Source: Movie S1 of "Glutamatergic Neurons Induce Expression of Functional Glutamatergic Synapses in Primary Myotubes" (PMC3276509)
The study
The authors grow primary mouse skeletal muscle cells (myotubes) in the same dish as glutamatergic neurons from mouse brain, which are not their normal partners. A Teflon ring keeps the neuron cell bodies apart from the muscle, but axons can cross it. They ask what kind of contacts, if any, form between the two.

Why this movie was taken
It is part of the functional tests on cortical neuron/myotube cocultures, 8-9 days old. It shows a myotube loaded with Fluo-4 AM, a calcium dye (shown in grey, brighter when calcium rises). Platinum electrodes stimulate axons crossing the Teflon wall. The bath conditions are saline, curare (blocks acetylcholine receptors), GYKI 52466 (blocks AMPA-type glutamate receptors; added with curare present) and washout. Wide-field fluorescence, 20x objective, acquired at 4 frames per second. Single panel. No clock or scale bar is visible in the first and last frames; playback speed, and where each bath change falls in the file, are not known.

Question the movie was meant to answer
Does myotube calcium change when the axons are stimulated, and does this depend on which receptors are blocked?

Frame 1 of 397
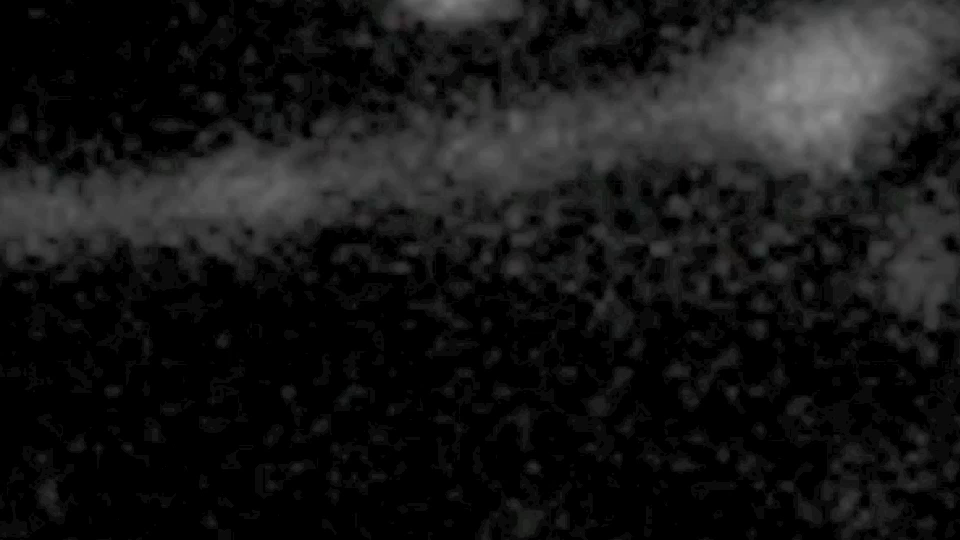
The myotube is at rest, with low calcium: Fluo-4 is dim along the whole visible length of this elongated muscle cell. One broad swelling is brighter, probably because the cell is thicker there or nuclei and dye gather there. Fluo-4 is not ratiometric, so this alone does not show higher calcium. Separate bright patches nearby are probably parts of other loaded cells. The cortical axons are not visible.

A myotube is a multinucleate cell made by fusion of myoblasts. In vertebrate muscle, motor axons normally release acetylcholine, nicotinic receptors depolarize the membrane, and the voltage sensor Cav1.1 triggers ryanodine receptors to release calcium from the sarcoplasmic reticulum. SERCA pumps then take it back up. Because action potentials spread this signal, a local synaptic input can raise calcium throughout the cell.

Here the partners are mismatched, since cortical axons release mainly glutamate. If stimulating them raises myotube calcium, curare will test for nicotinic transmission, and GYKI 52466 added on top will test for AMPA receptors. Recovery on washout would argue against a cell that has simply run down. Direct electrical excitation of the muscle and spontaneous activity are the main alternatives. This frame gives only the baseline, and the bath condition cannot be read from it.

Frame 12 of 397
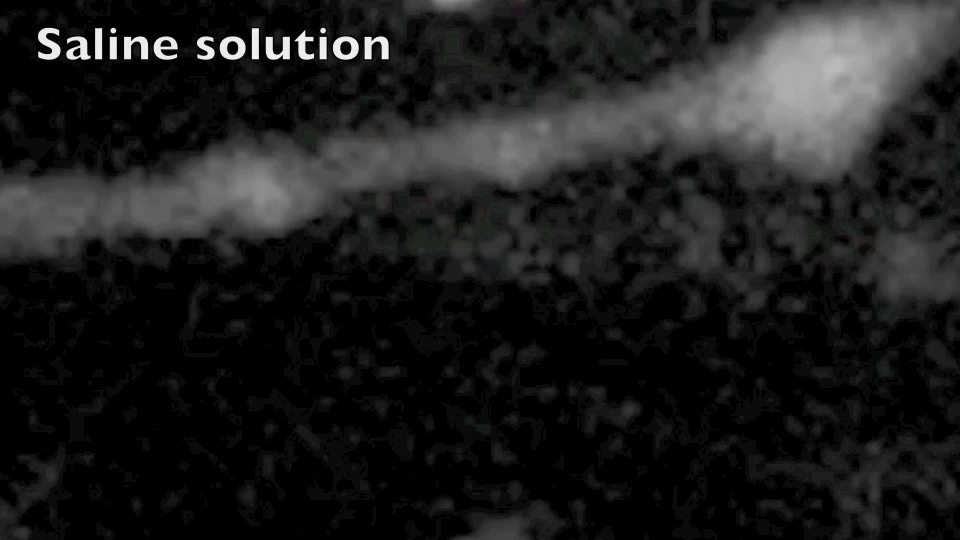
The myotube fires one rapid, cell-wide calcium transient in saline, with no blocker present according to the caption. Fluo-4 more than doubles along the whole visible length between one distinct image and the next, then loses about 70% of that rise by the following image, leaving the cell clearly above baseline. At 4 images per second each step is about 0.25 s if no acquired image was skipped. No wave can be seen travelling from one point, so the spread is faster than the acquisition can resolve. This fits a propagated muscle action potential releasing sarcoplasmic reticulum calcium everywhere at once, rather than slow calcium diffusion from a local contact. The fall probably reflects SERCA reuptake.

The swelling brightens together with the thinner shaft, which supports greater thickness or dye content there over a local calcium source. A small shaft thickening looks more compact as calcium falls, as a twitch or a focus change could produce.

Neighbouring loaded patches do not flash, which weakly argues against a field exciting everything, although they may not be excitable muscle. The stimulus is not marked, so axonal drive, direct excitation and spontaneous firing all remain possible.

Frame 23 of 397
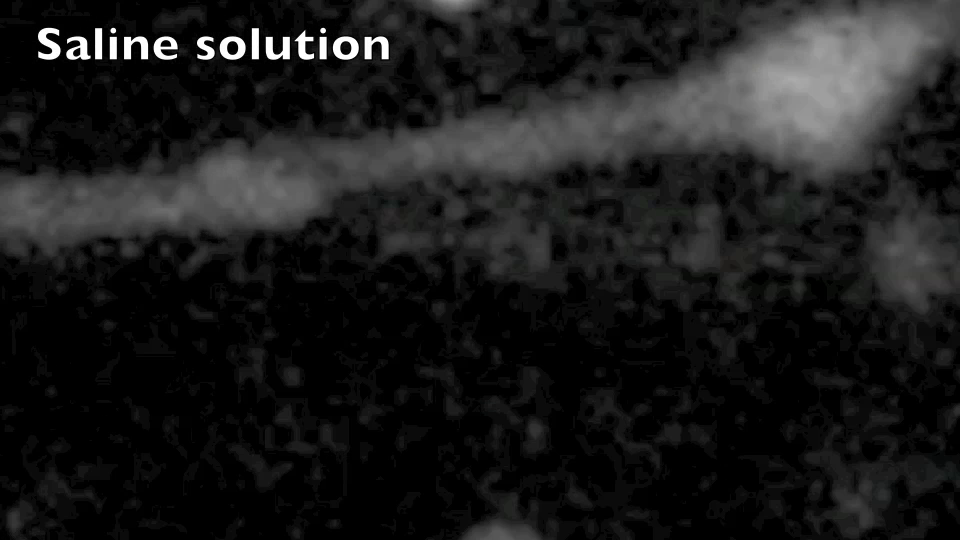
The myotube is still clearing calcium from its single transient and does not fire again while in saline. Fluo-4 sinks slightly further along the whole shaft and both thickened regions, much more gradually than the initial rise and fall. The cell therefore recovers in two phases: a fast drop, then a slow tail.

SERCA pumping back into the sarcoplasmic reticulum probably continues through this tail, working more slowly as cytosolic calcium nears rest, while calcium leaving buffers and the dye itself would prolong it. Immature myotubes generally have a less developed reticulum than adult fibres, which could also slow clearance. Bleaching would dim the dye too, but the neighbouring loaded patch does not fade in parallel, so calcium removal is the better reading.

The absence of a second spike shows that the cell is not firing continuously, but this quiet stretch is too short to exclude occasional spontaneous activity. It does not identify what triggered the first transient.

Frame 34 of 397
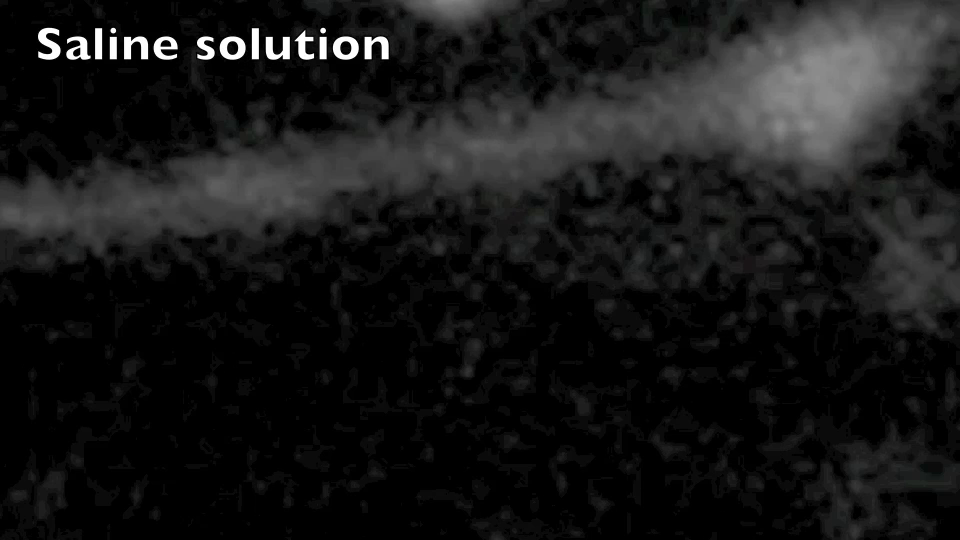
The myotube appears to drop to its resting calcium level, but its own recovery to rest has not been filmed. Fluo-4 falls in one step along the shaft and both thickened regions, and the image it lands on repeats the random background grain of the opening, pre-transient image. The recording has therefore been cut during the slow tail and joined back to its own beginning. The dim cell here is the myotube before it fired, not a cell that SERCA has finished clearing.

The neighbouring loaded patch and the edge patches step back at the same join, so this is neither muscle relaxation nor bleaching. Up to the cut, calcium was still falling slowly with about 16% of the rise remaining, while the neighbouring patch held its signal. Calcium removal from the myotube remains the best reading of that tail.

The silence here adds no evidence about excitability, because it is the same stretch of rest seen at the start. I cannot tell whether the axons were stimulated again.

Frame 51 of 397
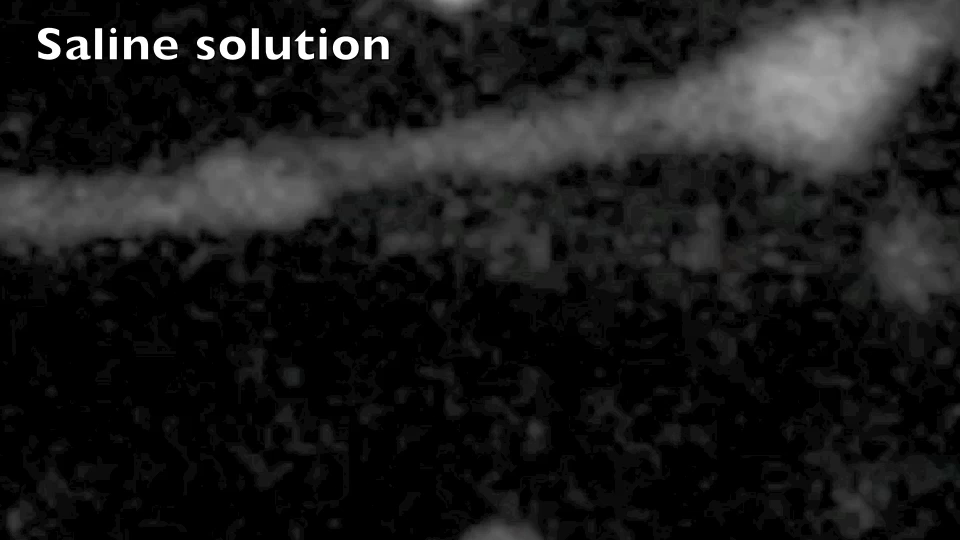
The myotube's first saline transient is shown again, so this is not a second response. Fluo-4 jumps along the shaft and both thickened regions in one image, loses most of that gain by the next and then declines slowly. Each image repeats the first cycle, including the random background grain, which independent recordings of the same cell cannot share. Replay is therefore the firm reading, rather than a release machinery that answered a second stimulus identically.

The biology remains that of one event: cell-wide release, best explained by a muscle action potential opening the sarcoplasmic reticulum along the whole cell, followed by fast and then slow clearance, probably by SERCA. The loaded patch that enters view as the transient falls is part of the same replayed sequence; tissue pull from a twitch or a field shift could explain it.

Because this is one recording seen twice, it says nothing about whether the cell recovers and can fire again, or whether each stimulus gives one response. The trigger remains unidentified.

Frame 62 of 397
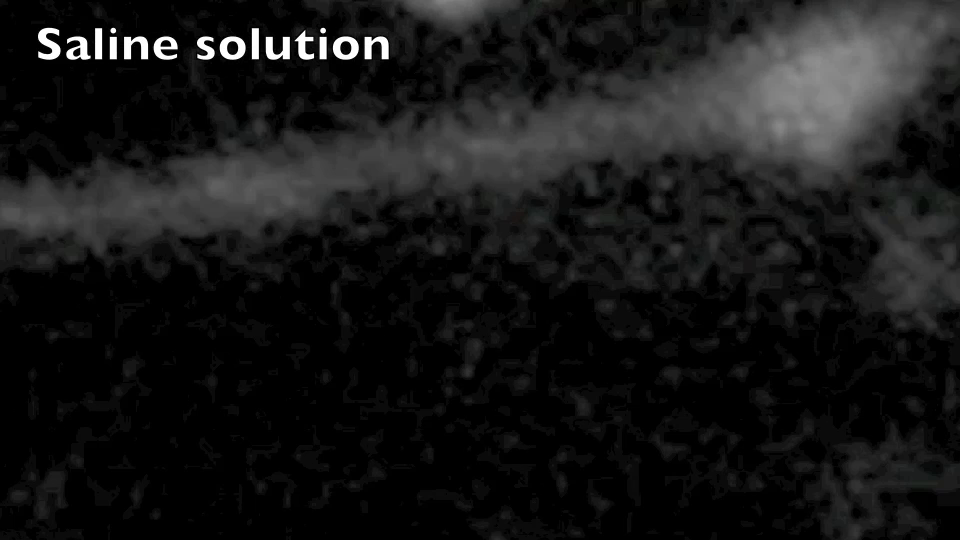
The myotube shows no new activity in saline: the slow clearance tail of the replayed transient is cut off and the pre-stimulus rest is shown again. Fluo-4 drops along the shaft and both thickened regions in one step, and the random background grain after the step is that of the opening image.

The patch beside the large swelling dims and the patch that had entered view leaves at the same join. Muscle relaxation is therefore not needed to explain these changes, and SERCA should not be credited with the step. How long the myotube really takes to clear its last calcium cannot be read from this footage.

The firm result is still a single, brief, cell-wide calcium release with partial recovery on record. The absence of another transient before this frame is not a test of excitability, since it is the same pre-stimulus stretch. The trigger is still untested.

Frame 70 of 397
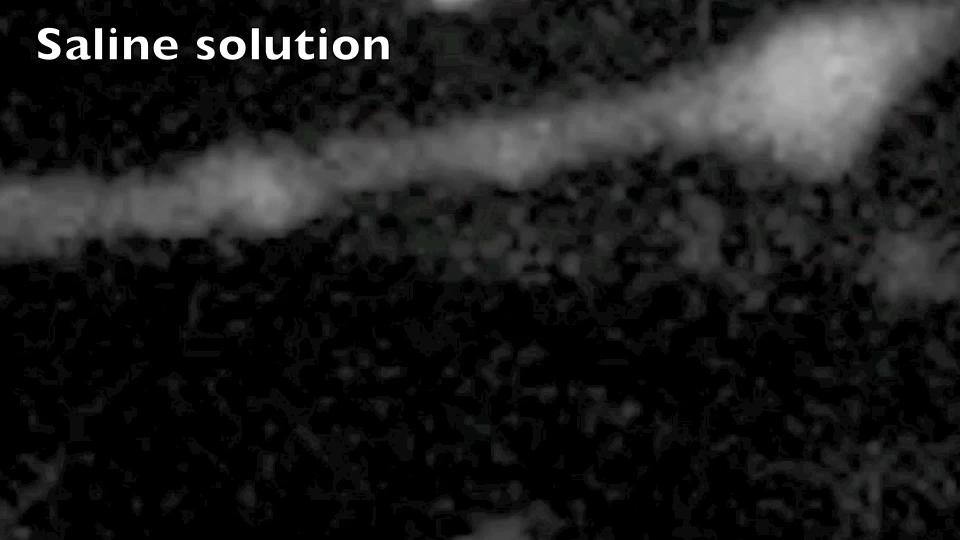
The myotube's saline transient is replayed for a third time, so it cannot be counted as a new response. Fluo-4 jumps from rest along the shaft and both thickened regions in one image, then loses about 70% of that gain by the next, with the same random background grain as the first event. The one underlying response still fits a muscle action potential releasing sarcoplasmic reticulum calcium along the whole cell, followed by rapid reuptake, probably by SERCA.

As calcium falls, the small shaft thickening looks more compact and a loaded patch enters the field edge. Because force lags calcium, a twitch could do this, but a focus or field shift remains possible, and seeing it again here does not strengthen either reading.

The neighbouring patches do not flash. One response per stimulus cannot be inferred from repeated footage, and the trigger still awaits the blockers.

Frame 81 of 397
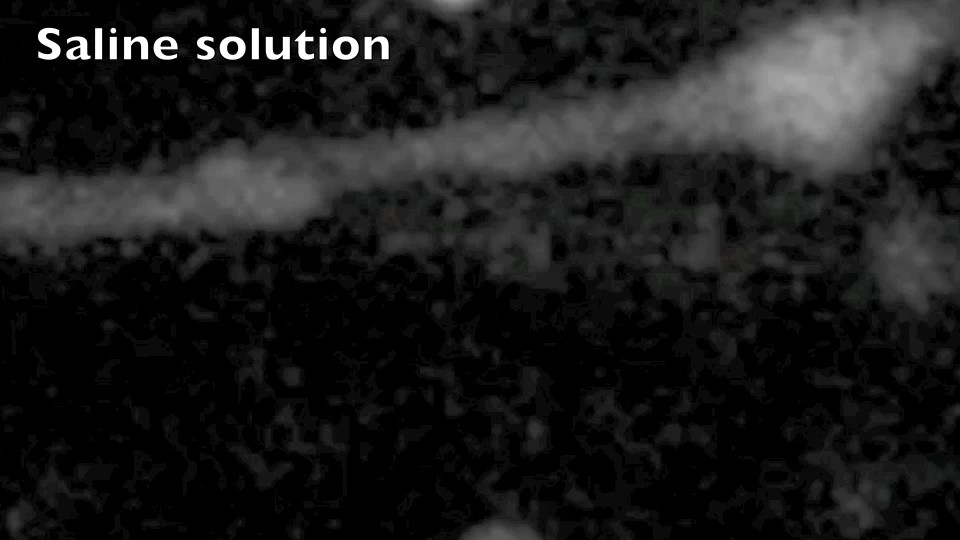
The myotube's slow calcium clearance after the saline transient is shown again, with no new event. Fluo-4 falls modestly along the shaft and both thickened regions over two successive images, far more slowly than the initial drop, and these images repeat those of the first tail. SERCA reuptake into the sarcoplasmic reticulum is the likely driver, with calcium unbinding from buffers stretching the tail.

The loaded patch beside the large swelling does not dim with the myotube and is, if anything, clearer. Within this one recorded decline, that favours calcium removal from the myotube over bleaching or a general loss of signal.

The small shaft thickening, compact just after the peak, spreads along the shaft as calcium falls. This would fit relaxation after a twitch, although a slight focus change could also soften it. The decay says how the cell resets, not whether axons triggered it.

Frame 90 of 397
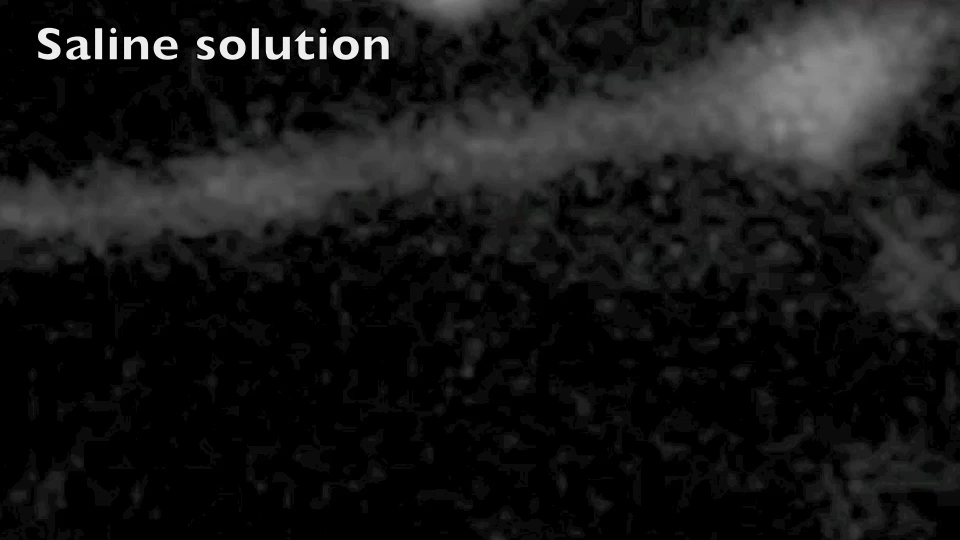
The myotube is returned to its pre-stimulus rest by another join in the footage, still under the saline caption, and nothing new happens. Fluo-4 drops along the shaft and both thickened regions in one step to the opening image, then stays level. The step is therefore not SERCA finishing its work, and the accompanying dimming and shift of the neighbouring patches are not relaxation of a pull on the cell sheet.

The smaller shift and slight sharpening of the shaft that follow join two images of the resting cell before it fired. Shaft calcium does not rise between them, so small focus or position changes can occur without a transient. That is a caution when reading shape changes after the peak as contraction.

The saline record so far contains one release and partial clearance of calcium. Only the blocker conditions can test whether glutamate or acetylcholine receptors drive it.

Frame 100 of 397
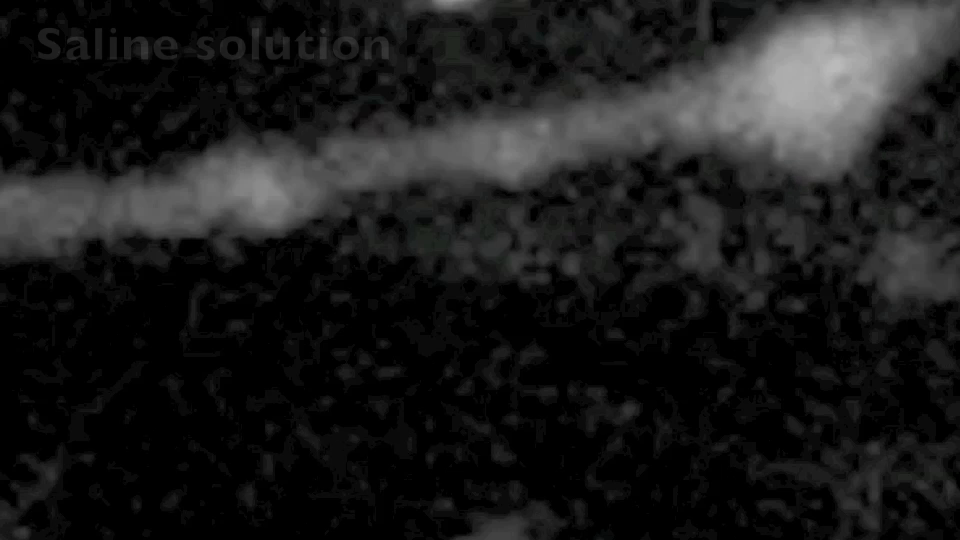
The myotube's single saline transient is replayed as the saline caption fades. Fluo-4 leaps from rest along the shaft and both thickened regions in one image, then loses most of that gain by the next, with the random background grain of the earlier cycles. The unchanged peak between them is one image held on screen, not a calcium plateau. With no front resolved, an action potential triggering sarcoplasmic reticulum release throughout the cell, followed by SERCA uptake, remains the best reading of the one event recorded.

As calcium falls, the small shaft thickening again becomes compact and rounded, and a loaded patch enters at the field edge. This fits a twitch lagging the calcium rise, though a focus shift is possible.

The four showings in saline amount to one response, so they say nothing about reliability or stimulus rate. The fading caption probably marks the end of the saline section, so the next condition should begin to test the trigger.

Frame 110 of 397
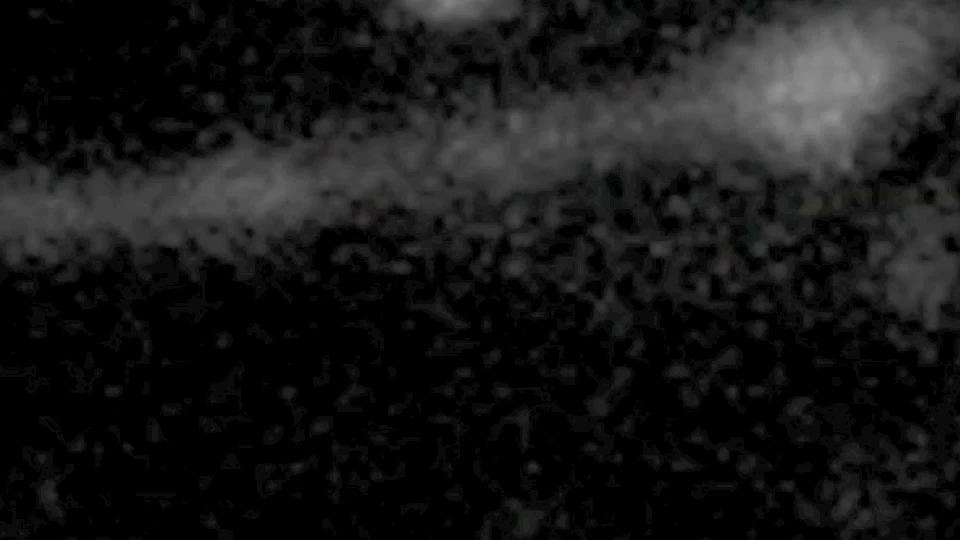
The myotube's slow clearance is shown only briefly before the footage is cut back to the resting cell, and no new transient occurs. Fluo-4 dims modestly along the shaft and both thickenings, as SERCA probably returns calcium to the sarcoplasmic reticulum, then drops abruptly to the pre-stimulus image. The last image of the earlier tails is missing here, so this cycle has been shortened in editing rather than by faster calcium removal.

At that join the shaft becomes broader and softer, the patch beside the swelling shifts and one edge patch almost vanishes while the opposite one shows more of itself. All of these return to the opening view together, so they are not evidence of relaxation after a twitch.

The saline caption has gone and no new one has appeared. This resting cell is the one seen before its first transient, so its silence cannot be credited to curare.

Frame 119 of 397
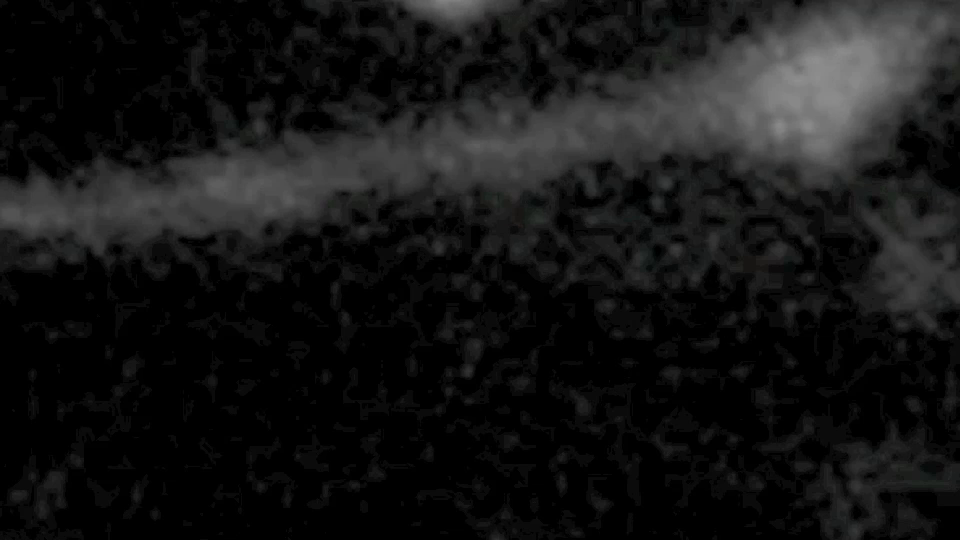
The myotube is shown at rest, with low calcium and no transient, but this is not a new observation of a quiet cell. Two pre-stimulus images are alternated briefly and then one is held, both with the random background grain seen in the opening rest. Fluo-4 stays at the same dim level along the shaft and both thickened regions.

The slight narrowing and smoothing of the shaft is the difference between those two images. Calcium does not rise with it, so it reflects a small focus or position change rather than contraction.

The cell's sarcoplasmic reticulum is presumably loaded, since it fired from this state in the saline recording. No new condition is labelled yet, so the rest cannot be credited to curare.

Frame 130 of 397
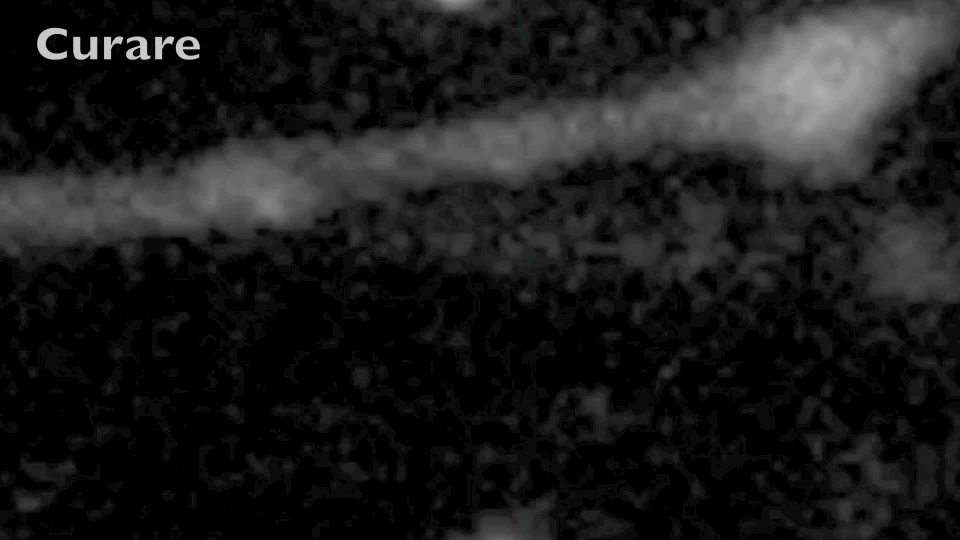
The myotube's saline transient is shown again as the next section begins, so no new response has been recorded. Fluo-4 jumps from rest along the shaft and both thickened regions with no resolved front, loses most of that gain by the next image, then declines slowly, repeating the images of the earlier cycles. The single event still fits an action potential triggering sarcoplasmic reticulum release, then probable SERCA uptake. The small shaft thickening rounds up as calcium falls and then begins to spread, as a twitch or focus shift could produce.

The curare caption fades in just after the rise. The same images ran under the saline caption, so at least one of the two labels is attached to footage not taken in that bath. This transient therefore cannot show that the cell fires without nicotinic receptors. A transient with its own background grain, starting under the full caption, would be the needed test.

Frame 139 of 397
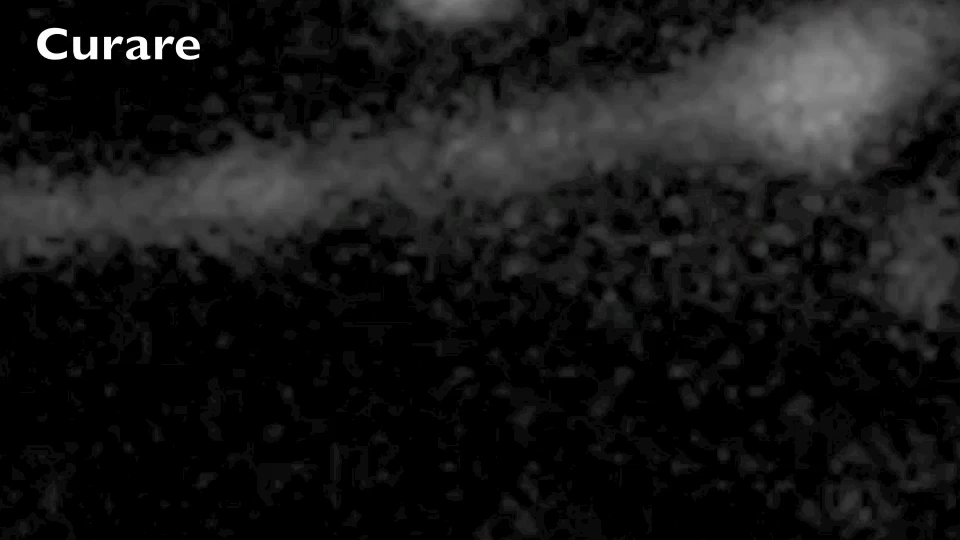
The myotube shows no new activity as the curare caption becomes fully visible. Fluo-4 falls slightly along the shaft and both thickened regions, the slow tail already seen in saline, then drops in one step to the pre-stimulus image. SERCA reuptake probably drives the slow part, but the step is the same join in the footage and not calcium removal.

The shaft turning broader and softer, the outward shift of the patch beside the swelling and the exchange of edge patches all belong to that join. They are not evidence of relaxation.

Curare competes with acetylcholine at surface nicotinic receptors and should not touch reticulum release or SERCA. However, recovery cannot be compared between saline and curare here, because the tail is the same footage. The useful test is still whether the resting cell can fire a new transient under curare.

